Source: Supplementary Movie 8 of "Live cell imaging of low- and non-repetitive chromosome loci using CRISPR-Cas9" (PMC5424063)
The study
The authors use catalytically inactive Cas9 (dCas9) and guide RNAs, some extended to recruit more fluorescent protein, to label chosen DNA sites in living human cells and follow their position and dynamics.

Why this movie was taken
It is one of the photobleaching tests (FRAP) of how dCas9 behaves at its target. Human U2OS cells stably expressing dCas9-GFP were transduced with a lentivirus carrying a telomere guide RNA. The single greyscale channel is GFP; dCas9-GFP is targeted to telomeres. Telomeres in the red ellipse were bleached with a focused 488 nm beam; the time of the bleach is not stated. HiLo microscopy, 300 ms per frame, 100 frames, printed clock 0 to 30 s. Scale bar 6 µm.

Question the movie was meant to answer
What happens to the dCas9-GFP signal at the targeted telomeres after bleaching, over the time filmed?

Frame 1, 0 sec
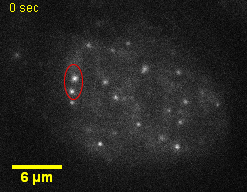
The telomeres of this living U2OS nucleus are carrying dCas9-GFP. The guide RNA pairs with the telomeric repeat, and because dCas9 cannot cut, it stays on the DNA as a tag. Each telomere has many tandem copies of the target, so many dCas9-GFP molecules gather there and stand out as a focus above the unbound and off-target protein in the nucleoplasm. Roughly twenty foci are distinguishable, fewer than the chromosome ends of this aneuploid line, as expected when HiLo light excites only a thin slab and some telomeres cluster or bind too little dCas9. Their unequal brightness probably reflects focus depth and repeat length; U2OS cells maintain telomeres by the ALT pathway, which is known to leave lengths very uneven.

Bleaching destroys the fluorescence but should leave the bound protein in place. Signal can return only if dark dCas9 leaves and bright dCas9 from the nucleoplasm replaces it, so recovery reports exchange at the target.

The two telomeres inside the ellipse are still among the brightest in the nucleus, so they appear unbleached. A dimmer telomere just outside it, and the others across the nucleus, can serve as controls for imaging fade and focus drift. The nucleoplasmic haze is faint but present, offering a modest replacement pool.

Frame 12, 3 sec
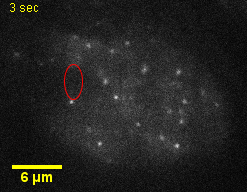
The two targeted telomeres have just been bleached: both dCas9-GFP foci persist to about 2 s, then are gone together by 3 s, with no gradual fade. dCas9 falling off or the telomeres leaving focus is unlikely to erase both at once while the telomere just outside the ellipse stays sharp and bright. That neighbour and most others keep their foci, so the damage to GFP is local. The chromosome ends are presumably still there, with dCas9 still paired to the repeats but carrying dark GFP.

The nucleoplasm inside and just around the ellipse is also darker than before, so the beam destroyed the nearby unbound or weakly bound dCas9-GFP too. Free protein normally diffuses back within seconds, so this haze should refill well before the foci if binding is long-lived. No focus has returned at either site yet, but so soon after the bleach that says little about exchange.

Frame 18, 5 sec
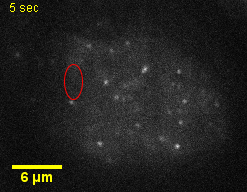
The two bleached telomeres are still dark about 2 s after losing their signal, yet bright dCas9-GFP is already returning to the nucleoplasm around them. Haze inside the ellipse climbs from about 0.6 to about 0.8 of the level just outside it, most of that within the first second or so. The unbleached nucleoplasm 2 to 5 µm away dims by roughly a tenth relative to the far side of the nucleus over the same time. Gain inside with loss nearby is what mixing by diffusion predicts, so part of the dCas9-GFP pool is mobile and crosses about a micrometre in a second or two. Replacement protein is therefore reaching these chromosome ends, and the limit is probably the sites themselves: dark dCas9 still occupies the repeats and has not let go. How much of the mobile protein carries a guide RNA is unknown, and two seconds is too short to rule out slower exchange.

The telomere just outside the ellipse dims, brightens and dims again but stays in place, as do several distant ones. Such reversible flicker probably reflects small movements in depth and photon noise rather than dCas9 leaving and rebinding. The persistence of most unbleached foci argues against a general loss of binding or focus.

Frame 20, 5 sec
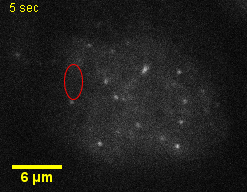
The two bleached telomeres remain dark over this fraction of a second, with no focus rebuilt at either site, so there is still no detectable exchange of dark for bright dCas9-GFP. The mobile haze inside the ellipse holds at about 0.8 of the level just outside, so most of its quick refilling happened before 5 s and the telomeres have not followed it.

In the last frame the haze drops by about a tenth across the whole nucleus, and the faint glow outside it drops too. Telomeres along the upper edge and the one just outside the ellipse dim, while the brightest focus gains. Weaker excitation would dim them all together, and dCas9 release would brighten the haze rather than darken it. A brief shift in depth between the cell and the thin lit slab explains the opposite responses, because telomeres lie at different heights. The frames cannot say whether the cell or the focus moved. The brightest focus is elongated, perhaps because it holds two telomeres lying close together, which is common in ALT cells.

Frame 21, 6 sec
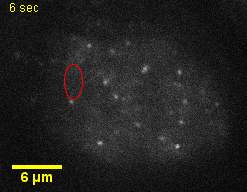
The two bleached telomeres are still without foci about 3 s after the bleach, so any exchange of dark for bright dCas9-GFP remains below detection. The nucleoplasm inside the ellipse looks brighter than in the previous frame, but so does the rest of the nucleus and the glow outside it. This step is the end of the brief focus shift and not a new arrival of mobile protein, which had already refilled most of the bleached haze by 5 s.

The telomere just outside the ellipse and those along the upper edge recover in place within 0.3 s, while the brightest focus dims back. That is far too fast and too coordinated for release and rebinding, so these chromosome ends kept their dCas9 throughout. The neighbour also shows that a telomere at this edge of the nucleus can still be in focus, which makes loss of focus a poor explanation for the dark pair. Their dCas9 is probably still bound, with its GFP bleached.

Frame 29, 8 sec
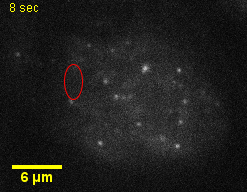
The two bleached telomeres still show no foci about 5 s after losing their signal, although the mobile haze around them has refilled. Between 6 and 8 s the haze inside the ellipse levels off at nearly nine-tenths of the level just outside, so bright dCas9-GFP has mixed in while the targets stay dark. The guide-paired complexes probably remain on the repeats, which fits the multi-hour dCas9 residence reported in other work [PMC12805899], although 5 s cannot establish such a lifetime here.

In the last frame the haze dips across the nucleus and outside it, and telomeres along the upper edge dim, while the brightest focus jumps from dim and broad to bright. This repeats the pattern seen late at 5 s. Uneven illumination would not brighten one focus as the rest dim, and dCas9 release would not be expected to lower the haze, so another brief shift in depth is the best reading. A dip this late cannot explain the bleached pair's darkness since 3 s.

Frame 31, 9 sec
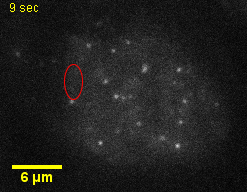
The two bleached telomeres have still not rebuilt a focus about 6 s after losing their signal, so exchange of dark for bright dCas9-GFP stays below detection. The haze inside the ellipse brightens in step with the nucleoplasm beside it, so this small rise is a return of focus; the mobile pool had already mixed in.

The telomere just outside the ellipse and those along the upper edge regain brightness in place within about 0.6 s, confirming that their late dip was reversible and that dCas9 had not left. The dark pair shows no such rebound, as expected if its GFP is destroyed. Meanwhile the brightest focus dims while keeping its elongated shape, about 0.7 by 0.5 µm, which again fits two telomeres close together or one extended one.

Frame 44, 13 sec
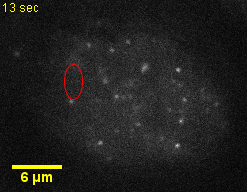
The two bleached telomeres have now stayed dark for about 10 s, so replacement of their dark dCas9-GFP by bright protein remains too slow to detect. The haze inside the ellipse has stayed at nearly nine-tenths of the level just outside since about 6 s, so bright mobile protein has been within reach for most of that time. Dissociation within a few seconds should have begun rebuilding foci if that protein carried guide RNA, so the longer wait favours stable binding. The telomere just outside stays in place, though somewhat dimmer.

Elsewhere, several telomeres near the middle and lower edge of the nucleus weaken gradually, as imaging fade of bound, unreplaced dCas9-GFP would produce. One toward the side opposite the ellipse grows brighter by about 10 s while shifting about 0.2 µm, and two faint foci below it, weakly present from the start, become clearer. Fade cannot brighten a telomere, so small movements in depth probably add to it. The brightest focus stays elongated along a similar axis, making noise alone a less likely cause and supporting two neighbouring telomeres, or one extended one.

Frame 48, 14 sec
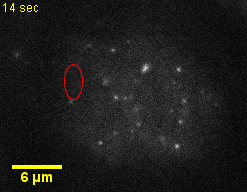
The two bleached telomeres remain dark about 11 s after losing their signal, so bright dCas9-GFP has still not visibly replaced the bleached protein. This fits stable guide-paired binding, but the last frame adds little because the haze around the ellipse dims too. At 13 s, when the telomere just outside was briefly sharp and bright, the pair still showed nothing, which is the stronger evidence.

That neighbour and two of the three upper-edge telomeres then fade in place, while the brightest focus, farther inside, becomes about half as bright again. The haze falls at both opposite edges of the nucleus and outside it, and hardly changes in the centre. A nucleus rocking to one side would dim one edge and spare or brighten the other. The same pattern occurred late at 5 s and at 8 s, so a brief shift in depth of the whole nucleus relative to the lit slab fits better, with the lower, thinner edges leaving focus first. dCas9 release and rebinding would not be expected to produce such coordinated opposite changes.

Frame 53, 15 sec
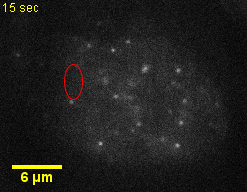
The two bleached telomeres still have no visible foci about 12 s after losing their signal, although focus on their side of the nucleus has partly returned. Upper-edge telomeres sharpen in place, one re-emerging only in the last fraction of a second, and the haze there recovers; the telomere just outside the ellipse is round and visible but only slightly brighter than at 14 s. Bright protein rebuilt on the pair should be easier to see now, so stable binding of dark dCas9 remains the best reading. Mobile dCas9-GFP has refilled the surrounding haze, so bright protein itself is present, but too little of it carrying guide RNA could still slow recovery.

As those edge telomeres sharpen, the brightest focus, strong since 14 s, dims and broadens. The telomere on the inner side of the ellipse, compact in the first seconds, is now blurred, probably because it has moved out of the focal slab. A broad, faint patch in mid-nucleus is also visible; it has been there since the start. Together these reverse the 14 s pattern and fit another shift in depth, with dCas9 staying bound.

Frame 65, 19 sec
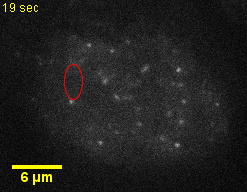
The two bleached telomeres still carry no visible bright dCas9-GFP about 16 s after losing their signal, so replacement remains below detection and stable binding of the dark protein stays favoured. The telomere just outside the ellipse holds its place and ends bright, so focus at this edge is good. Haze in and around the ellipse looks slightly higher by 19 s, but it also rises toward the nuclear edge, so this is better focus on that side and not further refilling.

The telomere on the inner side of the ellipse, blurred at 15 s, becomes compact again in place by about 18 s, and a fainter companion, at most a weak blur before, appears beside it from about 16 s and stays. Recovery at the same spot means its dCas9 had not left; new binding would not need a blurred precursor at the same place. The brightest focus meanwhile dims to about half its 14 s level but keeps its elongated axis, and a focus at the far edge, nearly lost at 14 s, is clear again. Both nuclear edges gain as the brightest focus loses, which fits a depth shift of the whole nucleus rather than a tilt, with imaging fade adding to some losses.

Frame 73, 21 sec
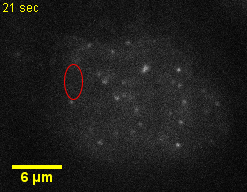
The two bleached telomeres still show no bright dCas9-GFP about 18 s after losing their signal, so exchange at these repeats remains undetectable. The stronger evidence comes at 20 s to early 21 s, when the telomere just outside the ellipse is compact and visible yet the pair stays dark. In the last frame that neighbour, the upper-edge telomeres and the haze around them all dim, so the pair's darkness there adds less.

As this edge fades, the brightest focus, nearly lost in the haze just after 19 s, regains strength and more than doubles, while several faint foci in the nuclear interior, visible weakly before, become somewhat clearer. This is the same pattern as at 8 and 14 s, most likely the nucleus shifting in depth relative to the lit slab, bringing some telomeres into focus while edge ones leave it. The rebound shows that the brightest focus had dimmed at 19 s mainly by leaving focus, with its dCas9-GFP neither lost nor bleached.

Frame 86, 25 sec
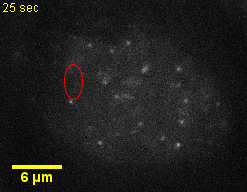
The two bleached telomeres still lack visible bright dCas9-GFP about 22 s after losing their signal. The telomere just outside the ellipse is compact and bright again at the end, so focus at this edge would reveal a substantial recovery. Haze inside the ellipse rises and falls with the haze around it, as expected once mobile dCas9-GFP has mixed in. Exchange thus remains below detection, and dark dCas9 held on the repeats is still the best reading.

At 23 s the haze dips across the nucleus and upper-edge telomeres weaken while the brightest focus stays strong, another brief shift in depth. The brightest focus then dims and broadens while keeping its axis. The neighbour flickers strongly from frame to frame throughout, so noise and local chromatin motion probably add to the shared shift. The broad, faint patch in mid-nucleus, present since the start, still holds its place. Such persistence over more than a micrometre fits a nuclear structure that retains dCas9-GFP, perhaps a nucleolus, where tagged dCas9 accumulates in other work [PMC12805899], or a group of out-of-focus telomeres; one channel cannot distinguish them.

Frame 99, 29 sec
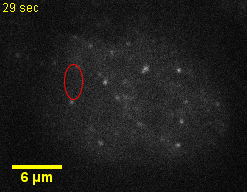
The two bleached telomeres still have no visible dCas9-GFP foci about 26 s after losing their signal, so bright protein has not detectably replaced the dark. The telomere just outside the ellipse dims and blurs after 25 s but stays detectable, so a weak recovery could be missed in the last seconds, though not a substantial one at the earlier, better-focused moments. Mobile dCas9-GFP refilled the surrounding haze within seconds of the bleach, so turnover within a few seconds is unlikely unless very little of that protein carried guide RNA. Stable binding remains the best reading, but 26 s cannot separate residence of minutes from hours.

Upper-edge telomeres also weaken, while the brightest focus and the one on the inner side of the ellipse strengthen in place from about 27 s, again fitting a small depth shift. The broad mid-nuclear patch becomes fainter after 26 s but does not vanish. Imaging fade and the depth shift could both contribute, so this dimming does not decide between a nucleolus and out-of-focus telomeres.

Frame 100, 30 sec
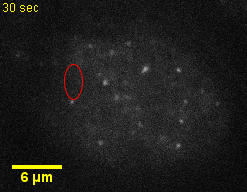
The two bleached telomeres end the movie without a visible dCas9-GFP focus, about 27 s after losing their signal. The telomere just outside the ellipse is compact and slightly clearer than at 29 s, so the nuclear edge is still near enough to focus for a substantial recovery to be seen. Averaged over the last few seconds, any return at either site is below about 5% of the starting signal.

Over the time filmed, then, bright protein did not detectably replace the dark, although mobile dCas9-GFP had refilled the haze around these telomeres within seconds. The simplest explanation is that bleached dCas9-GFP stays paired to the telomeric repeats for much longer than the movie lasts. If enough of the mobile protein carried guide RNA, so little return implies residence of at least several minutes. A shortage of guide-loaded dCas9 remains an untested alternative.

Most other telomeres keep their places, but typical ones now have about three-quarters of the brightness they had just after the bleach, and some about half. This is mostly imaging fade, with depth adding to it. The brightest focus is still elongated, with one end brighter, as two unequal neighbouring telomeres or one extended telomere would appear.

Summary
In this living U2OS nucleus, guide RNA pairs dCas9-GFP with telomeric repeats. Each telomere's many target copies gather enough protein to form a focus above the nucleoplasmic haze. Bleaching destroys GFP fluorescence but should leave dCas9 bound, so a focus can return only if bright protein replaces dark protein.

At 0 s, about twenty telomeres were visible, and the two in the ellipse were among the brightest. Both kept full brightness until they went dark together within 0.3 s at about 3 s, along with the nearby haze, while the telomere just outside kept its focus. The haze inside the ellipse then rose from about 0.6 to nearly 0.9 of the level just outside it, mostly within 2 to 3 s, as the nucleoplasm a few micrometres away lost signal: mobile dCas9-GFP mixed in. No focus returned at either site by 30 s, about 27 s after the bleach.

Most other telomeres held their places. Typical ones faded to about three-quarters of their brightness just after the bleach, probably mostly by imaging. Brief dips, as at 5, 8, 14 and 23 s, dimmed the haze and several edge telomeres together while the brightest focus gained, best explained by small shifts in depth between nucleus and lit slab.

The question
The dCas9-GFP signal at the two targeted telomeres disappeared and did not recover over about 27 s. The movie answers this clearly. The frames at 0 and 3 s show the loss; those at 13, 15, 20, 25 and 30 s show continued darkness while the neighbouring telomere is visible. Late in the movie any return is below about 5% of the starting signal, and one site drifted slightly down. The authors' legend to Supplementary Movie 9, whose frames are identical to these, also states that these spots did not recover.

The movie answers only partly why. Long-lived binding of dark dCas9 is the simplest explanation, and multi-hour residence is reported in other work [PMC12805899]. The refilled haze shows that bright dCas9-GFP reached the sites, but not how much of it carried guide RNA. If enough did, residence is at least several minutes. Two telomeres in one nucleus over 27 s cannot give the actual time or say how typical they are.

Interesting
The bleached haze refills within seconds while the telomeres stay dark, so the movie holds two pools of dCas9-GFP, one mobile and one held. I am confident of the difference, less so of how mobile protein divides between free and briefly off-target bound. The same bleach in cells without guide RNA, and with a mismatched guide, would separate these.

A faint focus lies well outside the visible nuclear haze and stays near the same place throughout, fading with time. It could be extrachromosomal telomeric DNA, of which U2OS cells average about 18 molecules per nucleus in other work [PMC4344523], a micronucleus, a protein aggregate or part of another cell. Its persistence is certain, its identity unknown. DNA and membrane stains, telomere FISH and a non-targeting guide would separate these.

The brightest remaining focus stays elongated, about 0.7 to 0.8 by 0.5 µm, along a similar axis, with one end brighter by 30 s. It may be two clustered telomeres, perhaps in an ALT-associated PML body, or one extended telomere. The shape is fairly certain, its cause uncertain. Super-resolution imaging with PML and telomere labelling, and comparison with telomerase-positive cells, would test this.

During the brief dips, haze at opposite nuclear edges and the glow outside the nucleus fall together and the centre hardly changes. This argues against the nucleus rocking and for a whole-field depth shift, of cell or microscope; I am moderately confident. Fast volumetric imaging with a nuclear-envelope marker and beads fixed to the coverslip would tell which moved.

